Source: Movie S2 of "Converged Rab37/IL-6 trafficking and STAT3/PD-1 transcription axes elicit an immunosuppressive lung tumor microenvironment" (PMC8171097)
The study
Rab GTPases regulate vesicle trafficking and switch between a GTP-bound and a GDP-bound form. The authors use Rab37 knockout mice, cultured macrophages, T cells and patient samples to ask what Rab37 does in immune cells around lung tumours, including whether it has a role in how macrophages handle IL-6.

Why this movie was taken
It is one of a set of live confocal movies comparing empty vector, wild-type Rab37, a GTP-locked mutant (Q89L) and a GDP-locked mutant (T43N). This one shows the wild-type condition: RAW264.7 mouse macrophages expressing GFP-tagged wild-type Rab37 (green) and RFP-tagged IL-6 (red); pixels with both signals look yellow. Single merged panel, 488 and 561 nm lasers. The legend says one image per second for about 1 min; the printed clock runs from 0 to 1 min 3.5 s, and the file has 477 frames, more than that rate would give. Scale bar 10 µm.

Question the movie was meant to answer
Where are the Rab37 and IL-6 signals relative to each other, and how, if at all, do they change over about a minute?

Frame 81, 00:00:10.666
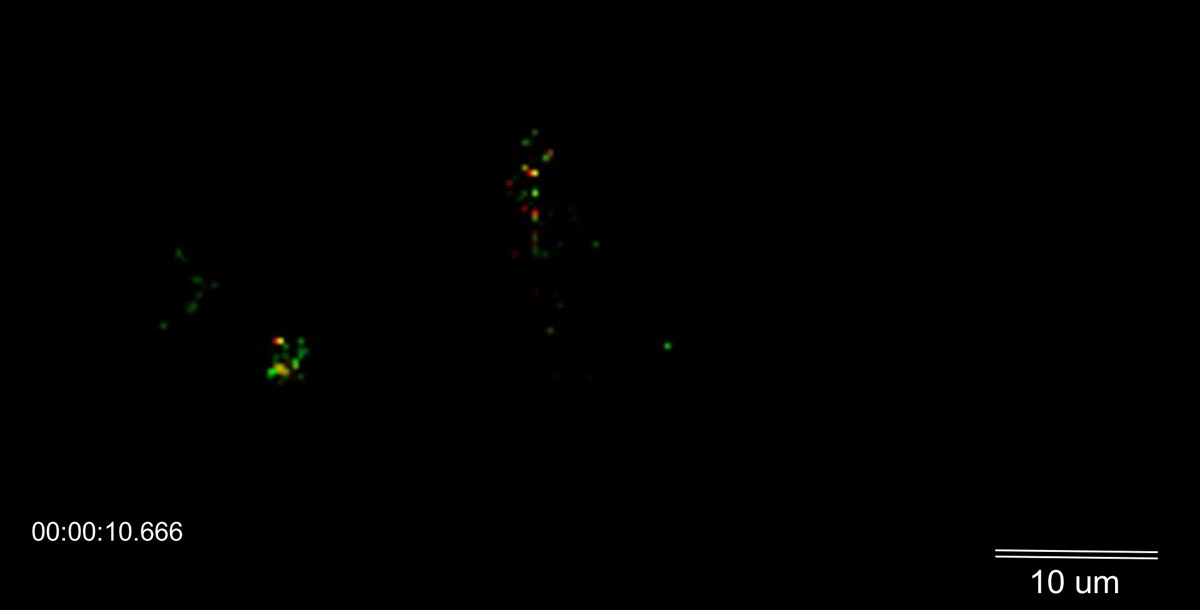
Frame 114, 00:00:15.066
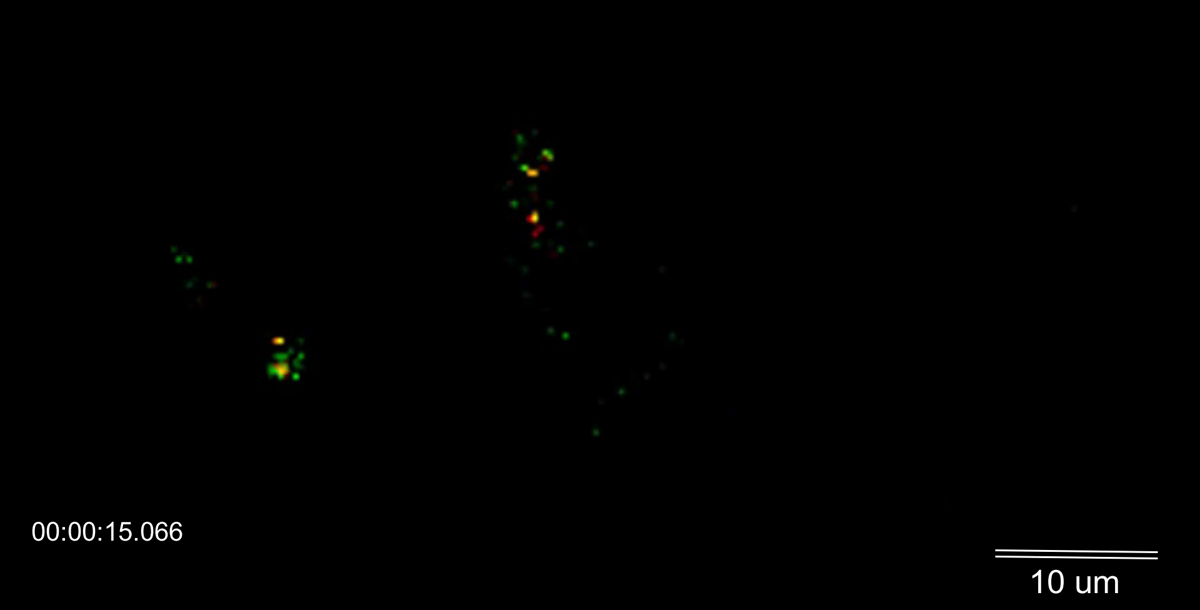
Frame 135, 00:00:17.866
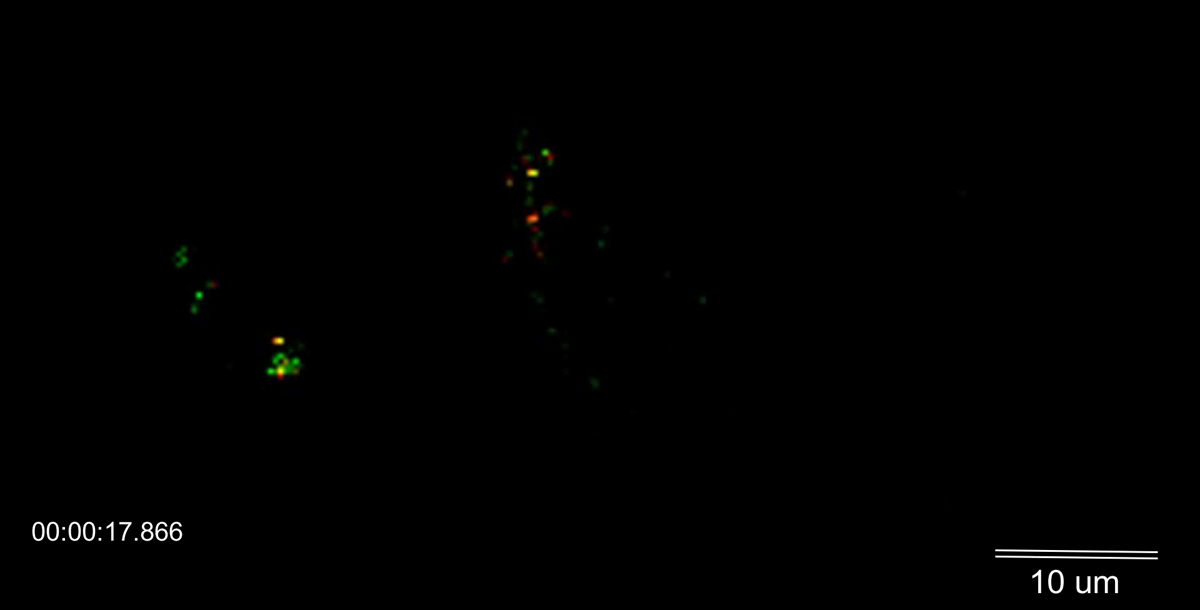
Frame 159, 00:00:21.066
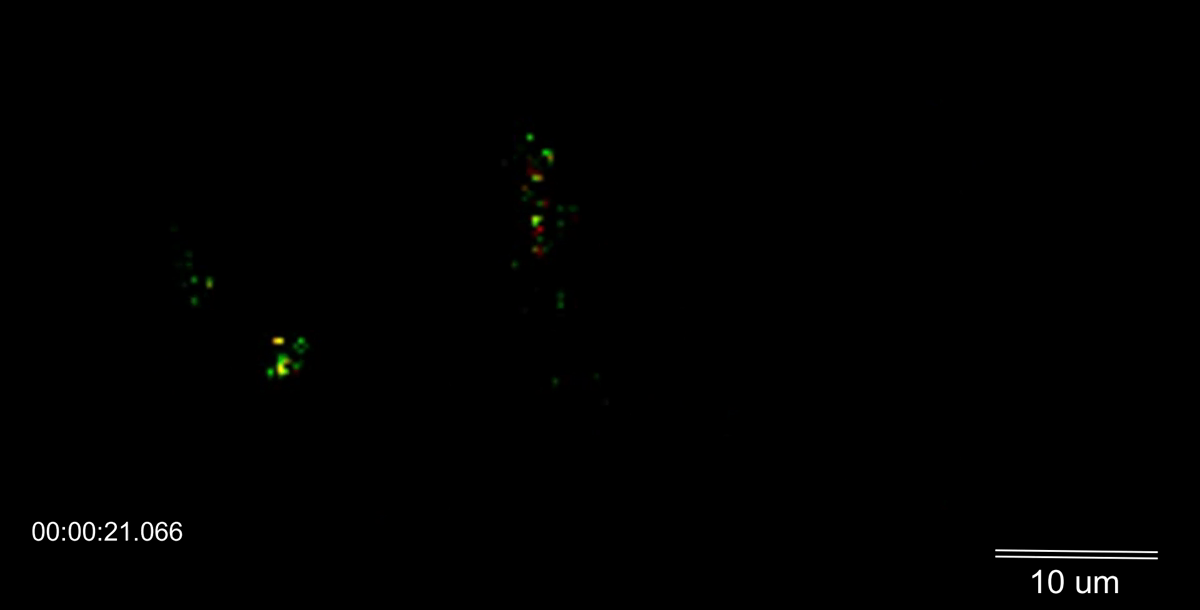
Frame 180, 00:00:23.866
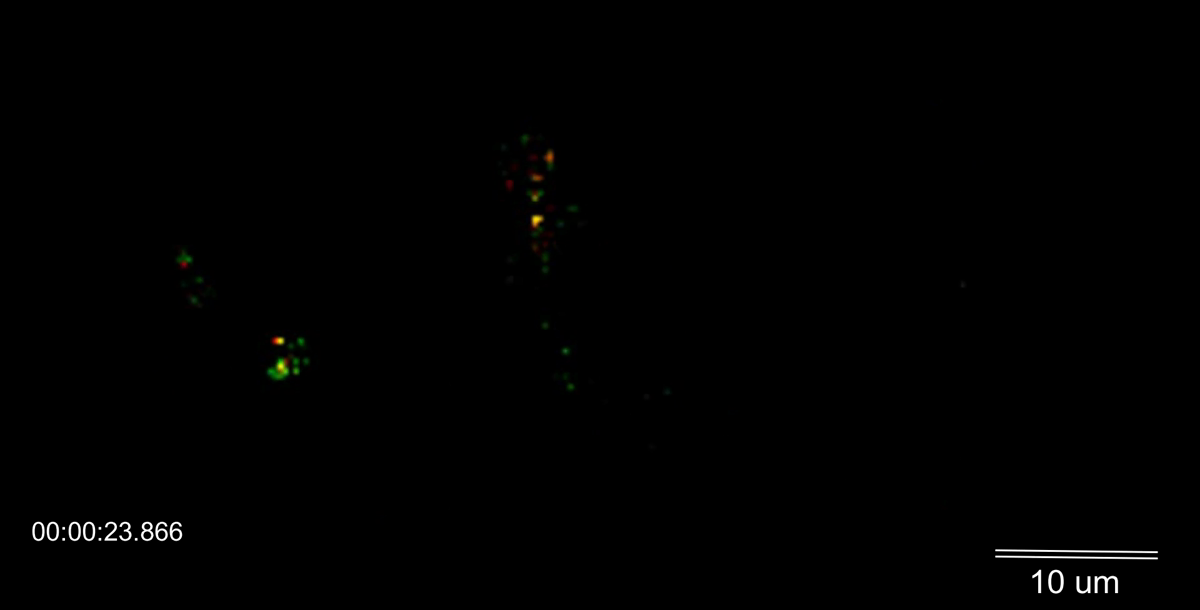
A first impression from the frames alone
One Rab37/IL-6 compartment creeps steadily in one direction at tens of nm/s while its neighbours stay put, and may continue along that path after it seems to break up. Seen: across the close-ups the main site moves along the arc toward the far arm, about 1.2 µm between 11 and 56 s. The tip's neighbour and the isolated spot hold position, so stage drift does not explain it. By my rough reading, the mixed spot that gains IL-6 in the last image, about 0.9 µm farther on, lies along the same direction. Note 20 left open whether the site moved or another vesicle replaced it; the path favours movement, although the final step looks faster than the earlier creep. Established: sustained microtubule motor runs are usually of order 0.5-2 µm/s, far faster than this. Inference: the compartment may be carried by actin flow, a slowly remodelling endosome or a local tug-of-war. It also swaps its Rab37/IL-6 balance several times on the way, which suggests one lasting platform that exchanges its proteins.

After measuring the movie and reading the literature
A Rab37/IL-6 spot creeps slowly toward the cell body
In one mouse macrophage, one of six spots that could be followed for long crept about one micrometre toward the cell body at about 23 nm/s, carrying both Rab37 and IL-6 signal; its later continuation and its apparent exchange of proteins are not supported, and what moves it was not tested.

What went against the claim comes first. The images are not independent: 67 of 69 isolated flashes in the four confocal movies last exactly two images, and image-difference statistics match a two-image running mean. Only about 26 of the 53 images are independent. Recorded pixels are about 0.31 µm, so the whole journey crosses about four. The site was picked afterwards; among 26 long tracks in four movies its net travel (P 0.015-0.019) would not survive correction, though its linearity (P 0.0008-0.005) may. The tests that would name a cause, cytoskeletal labels and drugs, do not exist here.

What remains is real movement of one spot: 1 of 6 long tracks in this movie meets the creep criterion. Between about 10 and 56 s it moves about 1 µm at 23 nm/s, in red (IL-6) and green (Rab37) alike, with R2 of 0.97 and 0.92. Splitting the movie into alternate images gives the same speed and R2 of 0.97 in both halves. The isolated spot and the bright neighbour have no net movement, so the stage did not drift. The channels share sideways wander, but so, somewhat less, do those of the static neighbour. A relay of vesicles on adjacent pixels is therefore less likely than one lasting body, not excluded. One fainter nearby site also moved, faster.

Two extensions fail. The late IL-6-rich spot follows from a separate spot already visible while the original remains. The colour swaps show no exchange: the static neighbour varies nearly as much, and the mover's colour ratio has no memory between independent images.

Repetition is weak. One of 13 long tracks with GTP-locked Rab37, one of 3 with GDP-locked and none of 4 in empty vector meet the criterion, but neither mutant track travels beyond a random walk. With one movie per condition, nothing follows about Rab37's switch.

Fig 2K places the site in the neck of a cell process above the cell body, so the motion is inward. The speed, 1.4 µm/min, falls in the range quoted for actin retrograde flow, and caveolin vesicles are known to ride such flow. That makes actin coupling plausible, not shown. The paper arrows the site as a trafficking vesicle without a speed; its plotted tracks come from TIRF. This is one modest example of familiar slow vesicle movement.

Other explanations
1. Stage or whole-cell drift. Against: static references. <2%.

2. Relay of vesicles on adjacent pixels. For: about 4 pixels crossed; centroids favour rows; the static neighbour hops a pixel and also co-wanders in both channels; two-image averaging smooths hand-offs. Against: linear in both half-samples and both channels; line beats staircase. About 20% before 56 s; about 65% for the final step (second spot coexists).

3. Undirected wander that happened to look straight. For: chosen afterwards; net P 0.015-0.019 does not survive correction for 26 tracks. Against: linearity P 0.0008-0.005. About 5-10%, overlapping with rival 2.

4. Microtubule tug-of-war: no test possible; about 20% as the driver.

5. Endosome remodelling or local shape change: no membrane label; about 35% as the driver.

6. Rab37-state dependence. Not testable: one movie per condition; mutant creepers are not beyond a random walk. Neither shown nor excluded.

7. Protein exchange on a lasting platform. Against: log red/green sd 0.46-0.56 in the mover, 0.43-0.49 in the static neighbour; in non-overlapping images the mover's ratio has no memory (autocorrelation 0.18 and -0.10), as uncorrelated noise gives. Not shown. The isolated spot keeps some slow ratio trend (0.38-0.48), consistent with its green fading first.

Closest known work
Nearest opened: PMC8076160 (passages): cytoplasmic caveolin-1 vesicles in U2OS cells move with retrograde flow of actin arcs toward the cell centre. Same: inward vesicle movement near the periphery. Differs: vesicle type, cell, actin labelled and perturbed there; I found no speed.

PMC2518865 (opened, passages): particles on protrusions move to the cell body at 2.2±0.8 µm/min with actin retrograde flow; also a 'slow drift' class. Same speed range and direction; surface particles, HeLa.

PMC8690922 (opened, passages): same group, Rab37 and CHI3L1 in RAW264.7; a few TIRF tracks; no creep speed in the passages read.

PMC8171097 (opened; source): arrows this site; no speed.

PMC4195697 (opened, passages): insulin granules stationary, diffusive or about 1.2 µm/s.

PMC2943471 (opened, passages): NK granules immobile, caged or directed, actin- and microtubule-dependent; Rab27a.

PMC4773767, PMC3694898 (abstracts only): Rab37 on mast-cell and insulin granules.

Left as new: a speed and direction for one Rab37/IL-6 spot in one cell.

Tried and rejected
Stage drift (static references). Pixel staircase (worse than a line, but the grid is coarse). Regional flow by cross-correlation: inconsistent, low correlations in the arc, no claim made. Protein exchange (static neighbour swaps as much; no memory in independent images). Continuation to the last image (second spot already present). Withdrawn from my first draft: that creep in Q89L and T43N argues against a Rab37-switch role; those tracks are not beyond a random walk (P 0.24-0.34). Also withdrawn: P values that treated averaged images as independent. TIRF: image-change detection failed (1 and 149 images kept). Green tracking of a third arc site jumped and was not used. Isolated-spot coordinates were wrong in a check, corrected in a check.

